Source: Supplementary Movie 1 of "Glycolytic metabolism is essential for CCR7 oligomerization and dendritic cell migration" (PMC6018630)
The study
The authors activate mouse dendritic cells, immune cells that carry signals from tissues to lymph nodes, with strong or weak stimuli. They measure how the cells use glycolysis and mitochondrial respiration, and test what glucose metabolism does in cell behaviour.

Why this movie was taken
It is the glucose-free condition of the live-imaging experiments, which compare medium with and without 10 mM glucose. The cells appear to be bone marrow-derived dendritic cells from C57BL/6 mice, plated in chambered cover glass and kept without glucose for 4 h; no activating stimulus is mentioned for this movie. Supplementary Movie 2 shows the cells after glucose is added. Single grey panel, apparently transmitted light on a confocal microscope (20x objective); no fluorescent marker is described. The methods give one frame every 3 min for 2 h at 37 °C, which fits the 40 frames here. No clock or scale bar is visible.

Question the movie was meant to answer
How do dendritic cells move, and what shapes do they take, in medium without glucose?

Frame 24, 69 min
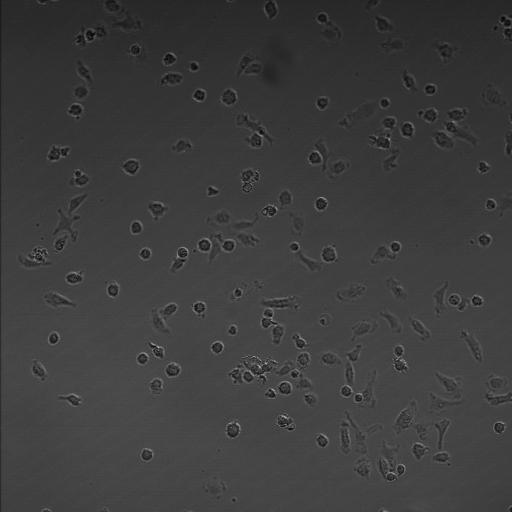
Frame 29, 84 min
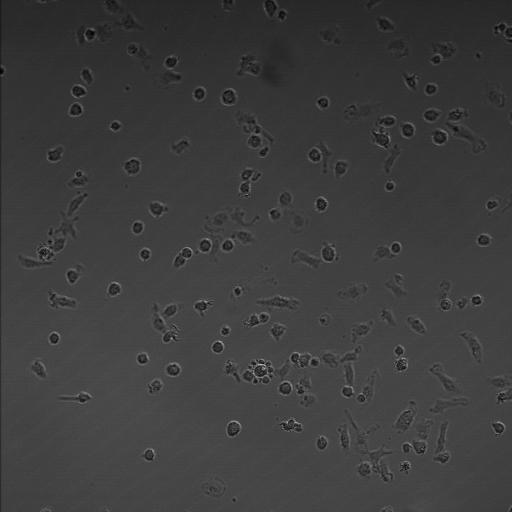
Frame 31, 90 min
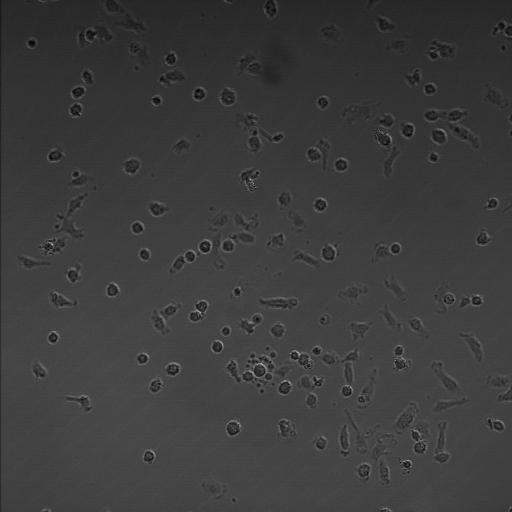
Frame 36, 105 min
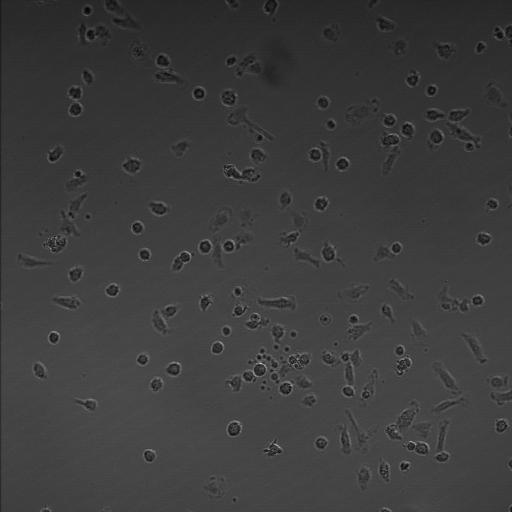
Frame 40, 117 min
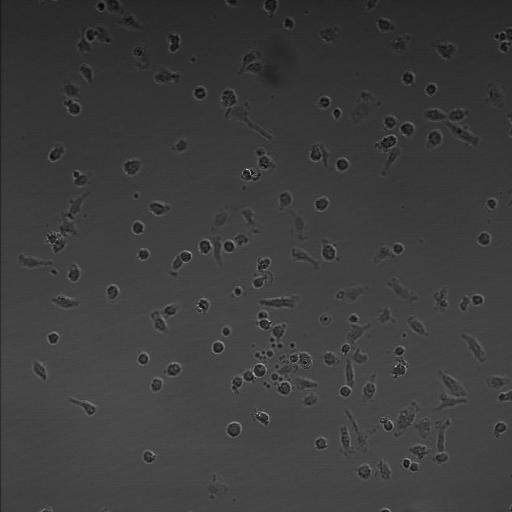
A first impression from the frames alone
The dying central cell releases many similar-sized round bodies that separate widely around an intact, smooth core. Seen: beads ring the body at 84 min, lie farther out at 90 to 96 min, and by 105 to 117 min are scattered several diameters away as discrete round bodies of broadly similar size, while a bright-rimmed core holds its place. Established: apoptotic bodies often stay clustered near the corpse, but apoptotic monocytes can extend beaded processes (apoptopodia) that sever and spread the bodies. Inference: these cells are of the same myeloid lineage, so a similar active disassembly is plausible, and wide dispersal could spread cell contents to neighbouring antigen-presenting cells. The large smooth core also permits a swollen, lytic end such as secondary necrosis. Flow or neighbours pushing the beads are alternatives.

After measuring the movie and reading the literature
A dying-looking immune cell sheds drifting round fragments
In one glucose-free field, a single ruffling cell from a dendritic-cell culture turned within about six minutes into a smooth round core ringed by roughly a dozen small bodies, whose later wandering needs nothing more than passive random motion.

No marker in this movie shows death, cell identity or a need for glucose lack, so those remain inference. What is seen is one event. A large cell enters the lower centre at about 9 min and ruffles for over an hour. At 78 to 81 min it is a granular ball; at 84 min it is a smooth, bright-rimmed sphere with beads pressed round it.

The beads are real. Detections in a fixed mask rise from mostly 3-9 to 17-21, about a dozen to fifteen true bodies, and 16 long tracks exist afterwards against one before. Median distance from the core grows from 10.9 to 19.7 px. The typical bead ends 1.4 core diameters away and the farthest about three, so the first reader's 'several diameters' is generous; most beads, not all, look alike. The core neither moves nor recovers for 33 min.

How do they spread? From 90 min, squared displacement grows nearly in proportion to time, and the outward step is 0.08 +- 0.24 px per frame. Simulated beads run through the same analysis show that a steady push of 2 px per frame would have been noticed; 0 to 0.5 fits, and 1 is disfavoured but not excluded. Random wandering plus a slight shared drift is enough. The first nine minutes are too coarse to exclude a brief ejection, and three-minute sampling cannot show the strings of beaded apoptopodia. The early rise in median distance is partly beads becoming visible.

Some evidence cuts against the simple account. Small dots lay at the site before the cell arrived, and it overlapped round neighbours at 54 to 69 min. It may have been a phagocyte losing cargo, or the core may be another cell.

Movie 2, the same field after glucose, opens with a second bead field beside a round core, spreading over time; its break-up was not recorded. The first core and its beads are gone from their place by then. None of three other persistent granular cells inspected broke up in Movie 1.

The source paper uses the movies for motility and shape; the passages, Fig. 5 and Supplementary Fig. 4 examined say nothing of fragments. The nearest opened work shows dying monocytes shedding bodies from beaded protrusions; in macrophages the beads are often pulled back. What remains new is the setting and a measured passive spread, from a single event. It is a sound observation of a known kind.

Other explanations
1. Release by beaded apoptopodia that sever, then passive spread (about 30%; overlaps the best reading, differing only in the release step). For: myeloid culture, many beads, a bleb apart at frame 27. Against: no strings seen; 3 min sampling and this resolution cannot test it. 
2. Primary lytic death, such as pyroptosis or necrosis (about 10%). For: one large smooth core. Against: rim and radius stable for 33 min. The second core in Movie 2 looks flatter in frames 15-20, but its fitted radius rises only briefly (5.0 to 7.0 px at frames 20-22), falls back to 5.0-6.0, and its rim contrast is noisy: no support for lysis. 
3. Flow or neighbours pushing beads (main cause about 10%, minor contributor likely). For: centroid of detections shifts about 8 px right and up to 10 px up, mean track drift. Against: individual tracks go in all quadrants. 
4. The ruffling cell was a phagocyte or a cell pair: it expelled ingested debris, or the core was another round cell beneath it (about 15%). For: small dots lay at the site before it arrived; it overlapped round neighbours at frames 19-24. Against: far more and larger bodies afterwards, and the ruffling cell is not seen leaving. 
5. Unrelated beads arriving from outside (under 3%): they first appear touching the core. 
6. Focus or compression artefact (under 2%): checks.

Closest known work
Nearest: PMC4490561 (opened): apoptotic human monocytes and THP-1 cells form beads-on-a-string protrusions (beads 1 um, or 1-4 um) that fragment into apoptotic bodies. Same: myeloid cell, many small bodies freed from a core. Different: strings and apoptosis shown there, neither here; UV or serum starvation, human cells. Left as new: only the setting, one cell of a mouse GM-CSF bone marrow culture without glucose, plus a measured passive spread. 
PMC12817897 (opened): infected THP-1 macrophages; vesicles on beaded apoptopodia mostly stay tethered and are often pulled back, unlike here. 
PMC12528690 (opened): states that blebbing then apoptopodia produce 1-5 um bodies; its own 'footprint' vesicles are substrate-anchored, unlike these wandering ones. 
PMC6004525 (opened): survival of DC2.4 cells under oxygen and glucose deprivation; no fragment imaging in the passages read. 
Not opened, abstracts only: PMC7210108, PMC6288192, PMC12401683, PMC3425542.

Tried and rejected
Blob detector: flat counts dominated by halos, failed on beads one can see, discarded. Volume balance from texture area: merged with neighbours, unusable. Wider-mask radial steps (means -0.5 to +1.8 px, SD 1.9-5.0) replaced by the calibrated test in a check. Linking in pre-event frames gave a spurious inward step (-1.88 +- 0.58, 1 long track), showing that false hits bias steps inward, hence the simulations with false hits. Repeat search in Movie 1: 0 of 3 other persistent granular cells inspected released a bead field by 117 min, so a granular look does not predict break-up. This core and its beads are absent from their place in Movie 2 frame 1: washed off, cleared or moved, fate unknown. Rim contrast as a lysis test: inconclusive.

